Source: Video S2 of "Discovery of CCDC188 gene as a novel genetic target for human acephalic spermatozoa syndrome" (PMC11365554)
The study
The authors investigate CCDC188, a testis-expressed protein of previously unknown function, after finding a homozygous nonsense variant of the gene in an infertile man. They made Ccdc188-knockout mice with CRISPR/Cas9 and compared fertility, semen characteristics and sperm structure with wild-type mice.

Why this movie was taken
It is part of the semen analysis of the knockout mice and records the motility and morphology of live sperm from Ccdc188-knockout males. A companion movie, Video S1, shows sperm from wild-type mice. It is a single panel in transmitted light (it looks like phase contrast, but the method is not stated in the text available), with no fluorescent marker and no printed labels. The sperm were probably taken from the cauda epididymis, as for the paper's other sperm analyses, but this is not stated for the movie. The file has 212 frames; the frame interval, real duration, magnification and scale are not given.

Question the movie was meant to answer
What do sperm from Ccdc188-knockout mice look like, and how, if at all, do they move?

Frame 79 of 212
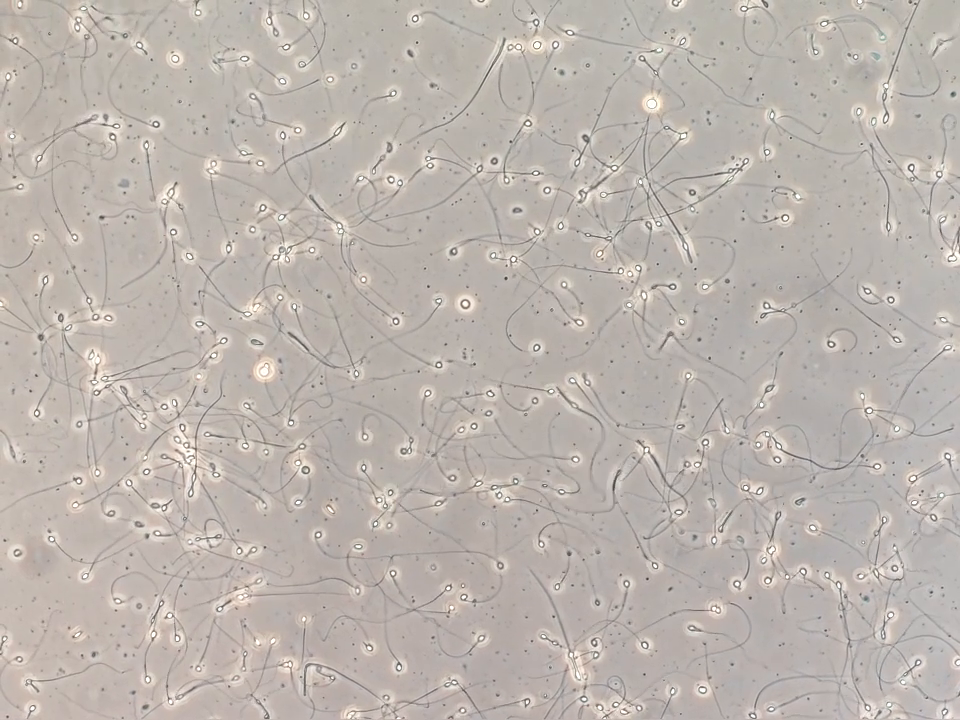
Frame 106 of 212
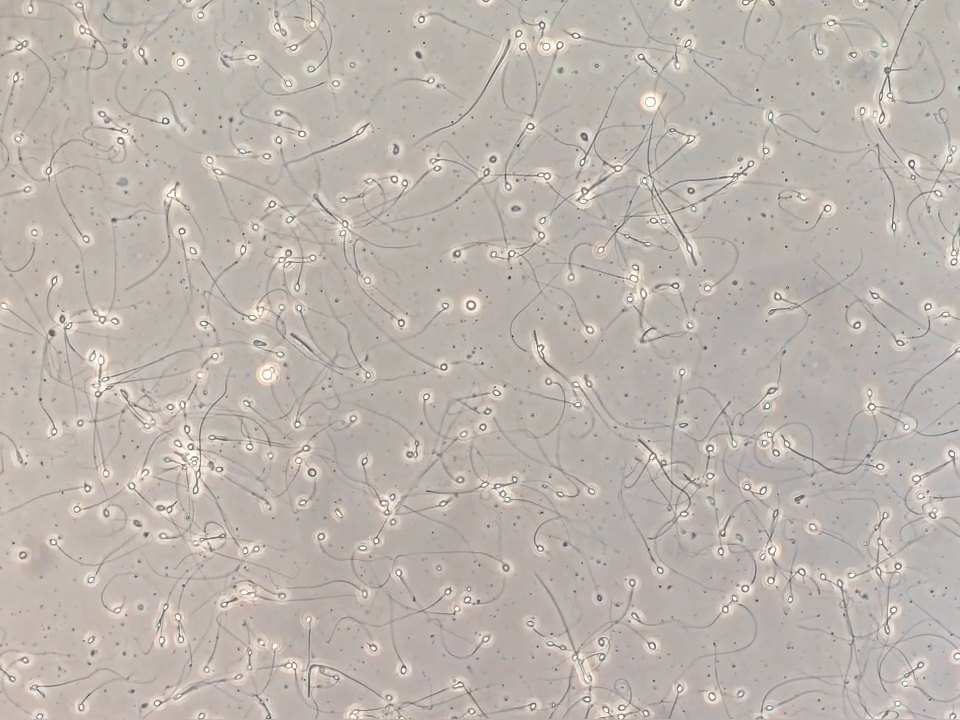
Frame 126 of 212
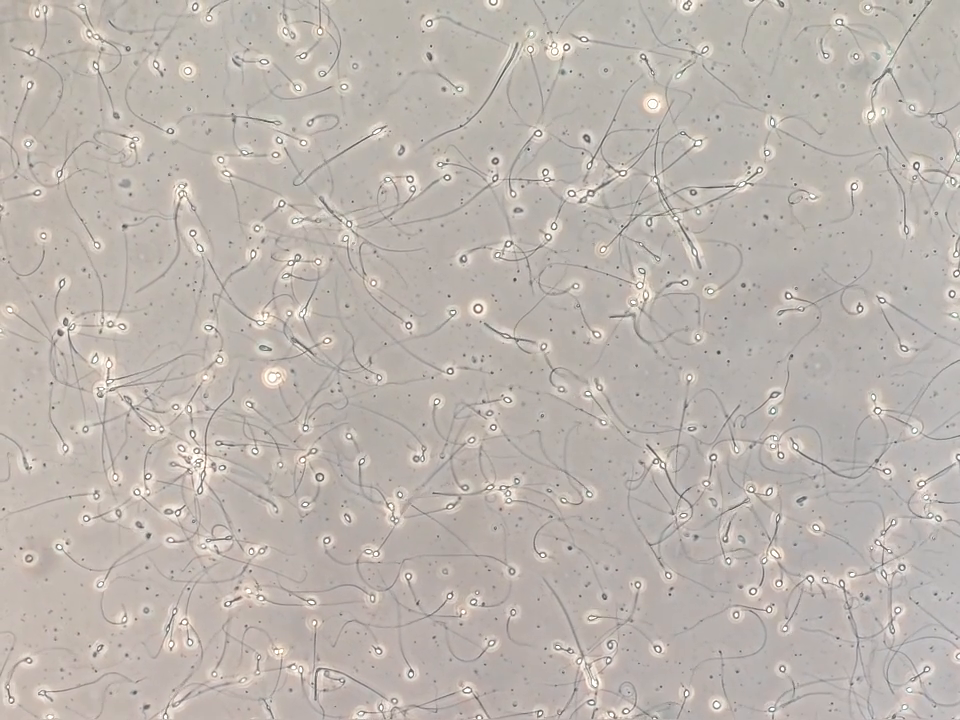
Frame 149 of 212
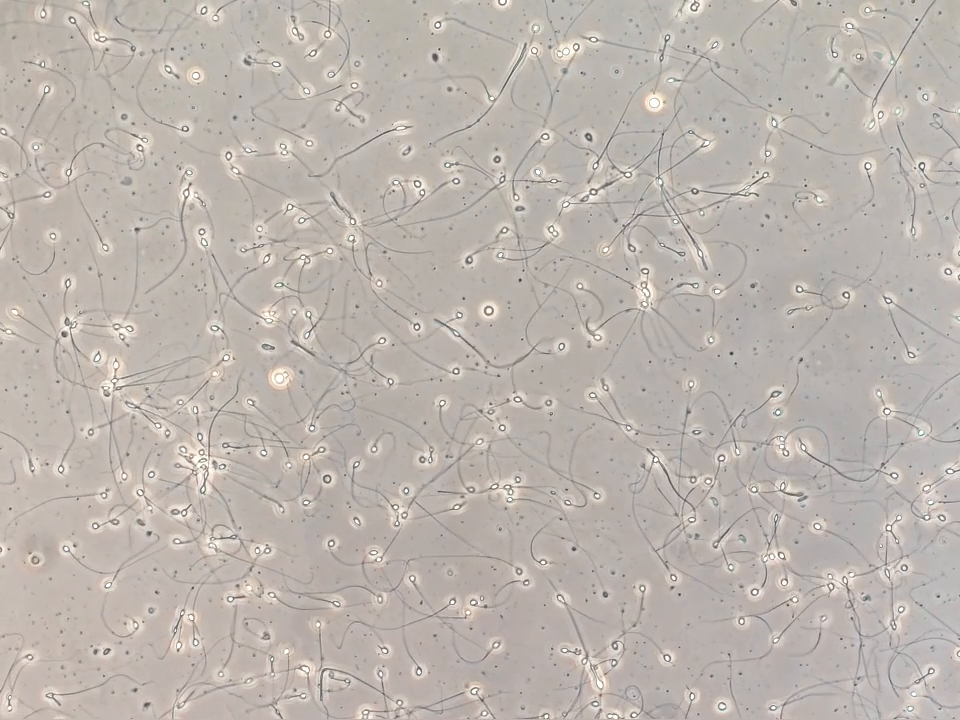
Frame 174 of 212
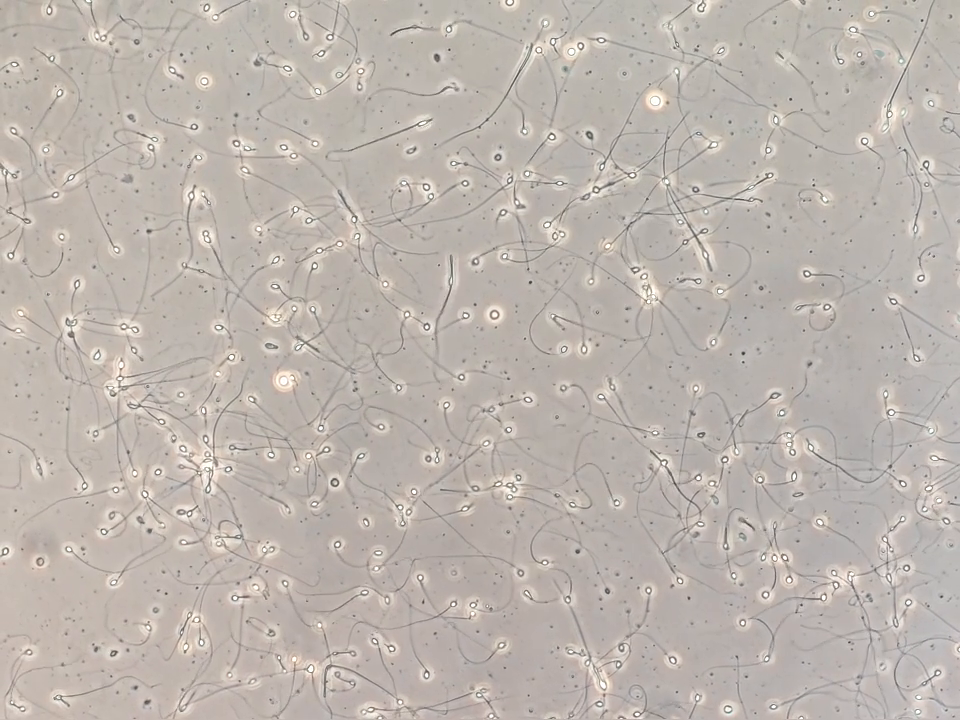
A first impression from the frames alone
A single-capped tail glides body first along a curved track with no obvious large bend. Seen: the refractile body leads, and the tail trails as a smooth arc roughly along the path already taken. It covers far more ground than nearby drifting objects, passes the dark oval around frames 91-109 and later turns. I linked it by position across sampled frames, so an identity swap is possible. Known: the thick-fronted swimmers advance with deep, visible bends. Inference: this may be a second mode of movement, either a small, fast or helical beat under-sampled here or a weak distal beat. If such a tail has lost its midpiece, the principal piece alone would have to power it. It also suggests that a static-looking arc need not mean an inactive axoneme, so motile cells may be under-counted.

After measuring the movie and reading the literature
A headless, single-capped sperm tail swims with bends
One headless mouse sperm tail with a bright blob at its front really does swim blob-first across the field, but viewing the frames in between shows it bends clearly to one side and then the other, so it is not gliding without bends.

Three tests that the mechanism needs cannot be done on this file: a mitochondrial dye, a metabolic block, and high-speed imaging at a known frame rate. What follows is about one measured cell.

Sperm from Ccdc188-knockout mice have lost their heads, and many tails in this movie carry one bright cap at the front. The first reader saw such a tail travel cap-first without obvious bends and proposed a second mode of movement.

The travel is real. A single cap can be followed from frame 70 to 197, and with less certainty from frame 41. It moves 251 px after drift is removed, while four landmarks move 25-51 px. It overlaps a resting cap at frames 64-69 and the dark oval at 92-98; in the second case it comes out with its tail attached.

The lack of bends is not real. Between the frames the reader saw, the tail forms S-bends of alternating sign close to the cap (72-80, 91-101, 110-116, 144-148, 164-185). Its angle to the path spans 48 degrees near the cap and 63 further back. This meets the reader's own refuting condition. The numbers are rougher than the pictures: crossing tails disturb the trace, a resting tail varies by 8.6 degrees at the innermost ring against 15.1 for the mover (though 0.5 against 6-11 for fast changes further out), and the spectral test was uninformative. I claim reversals, not a beat frequency.

Movement without a midpiece is plausible but untested. The tail behind the cap is about two to three and a half times fainter than the thick front piece of one neighbour. The paper shows disordered mitochondria inside the pinhead, and another laboratory's Ccdc188 knockout has tails shorter by about one midpiece and almost no mitochondrial sheath. Mitochondria in the cap could still work.

Substantial motility of these headless tails is already plotted (Fig. 1N, about 45%), and slow headless tails with displaced mitochondria are reported for Bag5. What is left is a mild tension: the other Ccdc188 study calls nearly all such sperm immotile, yet this tail, and about 5 cells among 28 inspected strips, advance. Whether counts miss slow cells cannot be said, because my search missed the focal cell and gives no rate. The wild-type movie has no comparable population. I judge this an ordinary, bending, headless swimmer, of modest interest.

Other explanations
1. A second, bendless mode (small fast or helical beat, weak distal beat): about 0.05. For: the tail is a smooth arc in frames 124-128. Against: large bends close to the cap in many frames.
2. Aliasing of a fast beat into an apparently slow one: about 0.15. For: frame rate unknown; the thick-fronted cell changes shape within 1-3 frames. Against: shape changes smoothly over consecutive frames 72-83 and 110-123. A superimposed faster ripple is not excluded. This rival would still be a bending swimmer.
3. Passive drift or towing: under 0.03. Landmarks move 25-51 px in the same frames; no towing cell is seen.
4. Identity swap: about 0.03 for frames 70-197; about 0.1 for the link back before frame 64, because two caps overlap at 64-69.
5. The midpiece is folded inside the cap rather than lost: about 0.25. The paper's TEM shows mitochondria heaped in the pinhead; the movie cannot separate this from loss.

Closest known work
Nearest, PMC11736427 (opened, passages): an independent Ccdc188 knockout mouse. Same: headless tails, shorter (92.8 vs 116.0 um), mitochondrial sheath in 2.7%, reduced CASA motility; authors suggest midpiece loss explains it. Different: it calls nearly all such sperm immotile. Left as new here: 1 thin, single-capped Ccdc188 tail seen to swim 251 px with alternating bends; 'nearly all' does not exclude this.
PMC11015022 (opened, passages): Bag5 knockout headless tails, excess residual cytoplasm containing the mitochondrial marker, no mitochondrial sheath, limited lower progressive motility on movies. Same kind of cell and movement, different gene; no waveform in the passages read.
PMC9445201 (abstract in search only): in mouse sperm respiration is in the midpiece and glycolysis in the principal piece, which makes midpiece-free beating unsurprising.
PMC8363609 (Centlein, abstract in search only): headless sperm from the same SUN5-PMFBP1 link; motility not checked.

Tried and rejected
Free nearest-peak tracking: jumped to a resting cap and to the oval's surroundings. Whole-tail tracing: jumped onto crossing tails, so only the tail near the cap was measured. Spectra: 1 of 5 mover traces significant, the visibly beating cell not, so discarded. Automatic count of movers: misses the focal cell and contains duplicates, not used as a rate. The mover's tail length: distal tail lost among others.

